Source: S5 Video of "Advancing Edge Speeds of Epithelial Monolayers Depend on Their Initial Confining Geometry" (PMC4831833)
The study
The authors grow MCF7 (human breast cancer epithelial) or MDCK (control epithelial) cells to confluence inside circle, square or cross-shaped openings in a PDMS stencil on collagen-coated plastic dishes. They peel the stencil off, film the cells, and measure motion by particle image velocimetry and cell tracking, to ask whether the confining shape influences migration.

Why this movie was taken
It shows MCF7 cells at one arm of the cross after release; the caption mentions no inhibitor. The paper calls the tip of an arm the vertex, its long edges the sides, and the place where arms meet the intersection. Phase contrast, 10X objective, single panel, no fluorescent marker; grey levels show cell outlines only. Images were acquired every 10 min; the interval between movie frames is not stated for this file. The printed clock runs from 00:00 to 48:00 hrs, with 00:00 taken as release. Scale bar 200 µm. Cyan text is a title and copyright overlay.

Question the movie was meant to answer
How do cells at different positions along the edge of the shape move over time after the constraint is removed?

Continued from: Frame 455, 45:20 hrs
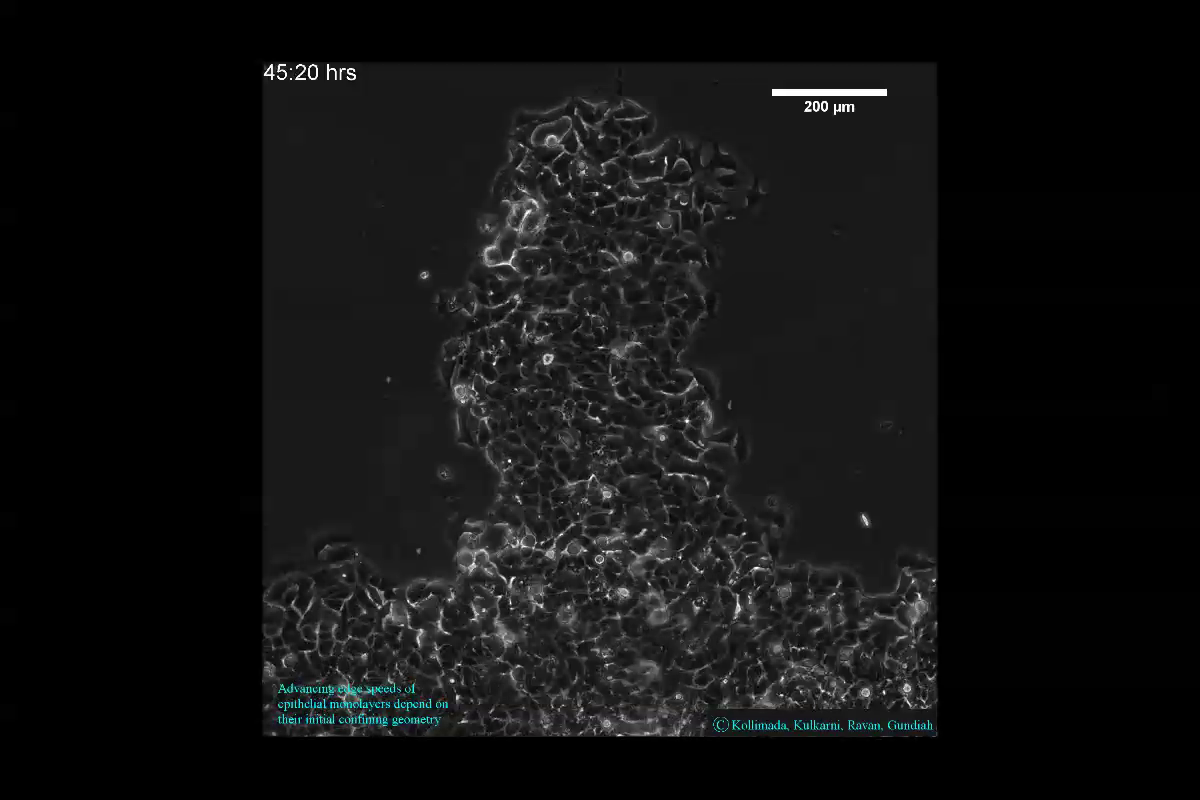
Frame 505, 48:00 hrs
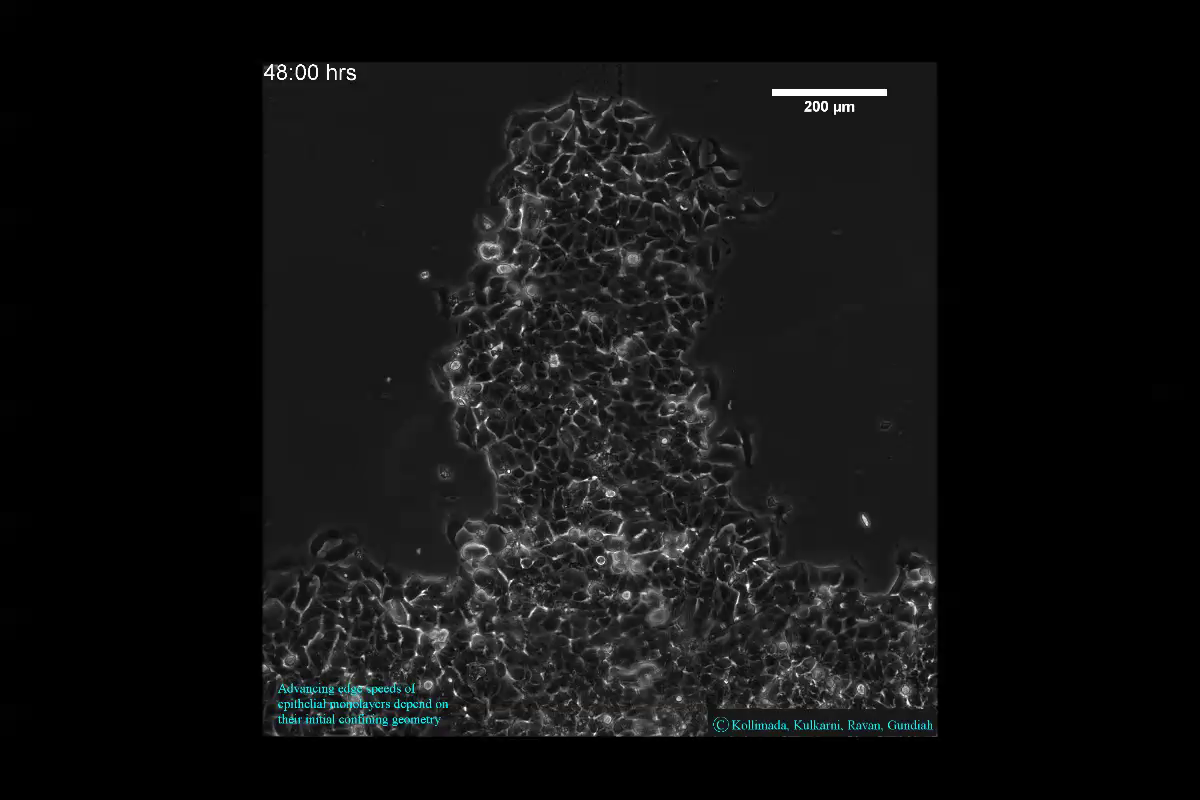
The sheet ends the movie slowing further and relaxing rather than surging outward. Most borders gain only about 5-15 µm, and the tip no more than 10. The lobe behind the vertex loses its compact front: part of its border draws back while a thin, curved process reaches about 20 µm further, so protrusion and retraction now coexist there. Below the right-hand notch, the long arc of stretched cells becomes smaller polygonal cells, suggesting that junctional strain eased through rearrangement. Nearby bright-bordered cells may be locally crowded or contracted.

On the upper left, the contracted cluster has largely flattened, leaving rounded cells at the margin that may be mitotic, dying or detaching. At the left intersection corner, large cells spread out again by about 10-15 µm, while the concave stretch hardly moves.

Over 48 hours, the arm has widened from about 120 to roughly 370-490 µm, averaging a little over 3 µm per hour per side, with little lengthening. Position therefore shaped advance, but the relative roles of traction, spreading and division remain unresolved.

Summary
MCF7 cells form a coupled epithelial sheet: border cells spread on collagen, and junctions probably pass their pull to followers, although crowding and division could push too. At 00:00 the arm is about 120 µm wide and its cells are compact. By 05:20 border cells have spread with thin rims, at about 2 µm per hour per side. By 10:40 multicellular lobes lead near the intersection and behind the vertex, and cells near the intersection lie stretched across the arm. Spreading quickens to its peak at 18:40-24:00, with about 8 µm per hour in the fastest lobes. By 29:20 one left stretch has stalled, and by 34:40 it is a concave arc between advancing neighbours. After 34:40 the sheet covers new substrate at about half its peak rate or less. Clefts open and close, some border patches draw back, and stretched cells become more polygonal, suggesting relief of strain. By 48:00 the arm is roughly 370-490 µm wide. The sheet stays joined throughout. Traction, division and junctional tension are inferred, as none was measured.

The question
Position shapes edge motion, but the movie answers only partly. From 00:00 to 48:00 the vertex gains about 30-40 µm, under 1 µm per hour, so its extra free space does not make it lead. The sides and adjoining arms average about 3-4 µm per hour, with large local differences. Beside the right intersection corner the arm's side moves over 200 µm, against about 115 µm at the mid-arm notch (48:00), so that corner fills strongly, partly because two fronts meet there. Speed also changes with time: slow until 10:40, fastest by 24:00, slowing after 34:40, with local retractions at 40:00-48:00. One arm cannot separate geometry from local variation. The study's MDCK arm shows the same bias, its vertex gaining about 100 µm in 16 hours while its sides gain more. A blebbistatin-treated MCF7 arm, tapered from the start, widens only about half as fast and opens a hole, so myosin II probably supports both spreading and cohesion.

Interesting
1. The vertex barely lengthens while cells just behind it fan sideways (10:40-40:00). In other epithelial gaps, edges protruding into the free space also lag until their neighbours catch up (PMC4510701), and the MDCK vertex lags too, so shape is a likely cause. The faint track beyond this tip may still be poor substrate. The stall is clear, its cause uncertain. Recoating with collagen after peeling, plus traction microscopy, would separate these.

2. One left mid-arm stretch stops advancing, becomes concave and moves only about 25-40 µm in the last day (24:00-48:00). A contractile actomyosin cable could shape it, but cables at concave edges usually pull forward (PMC4510701), so locally poor adhesion or protrusion may hold it. I am fairly sure of the stall and unsure of the cable. Live actin and myosin labels, laser cutting and blebbistatin would test it.

3. The arm more than triples in width, yet many interior cells at 48:00 look no larger than at 00:00. Cell number has therefore probably risen by division, or by influx from the intersection, unless cells were piled up initially. Confidence is moderate, because outlines are an imperfect guide to cell size. Nuclear tracking with and without mitomycin C would tell.

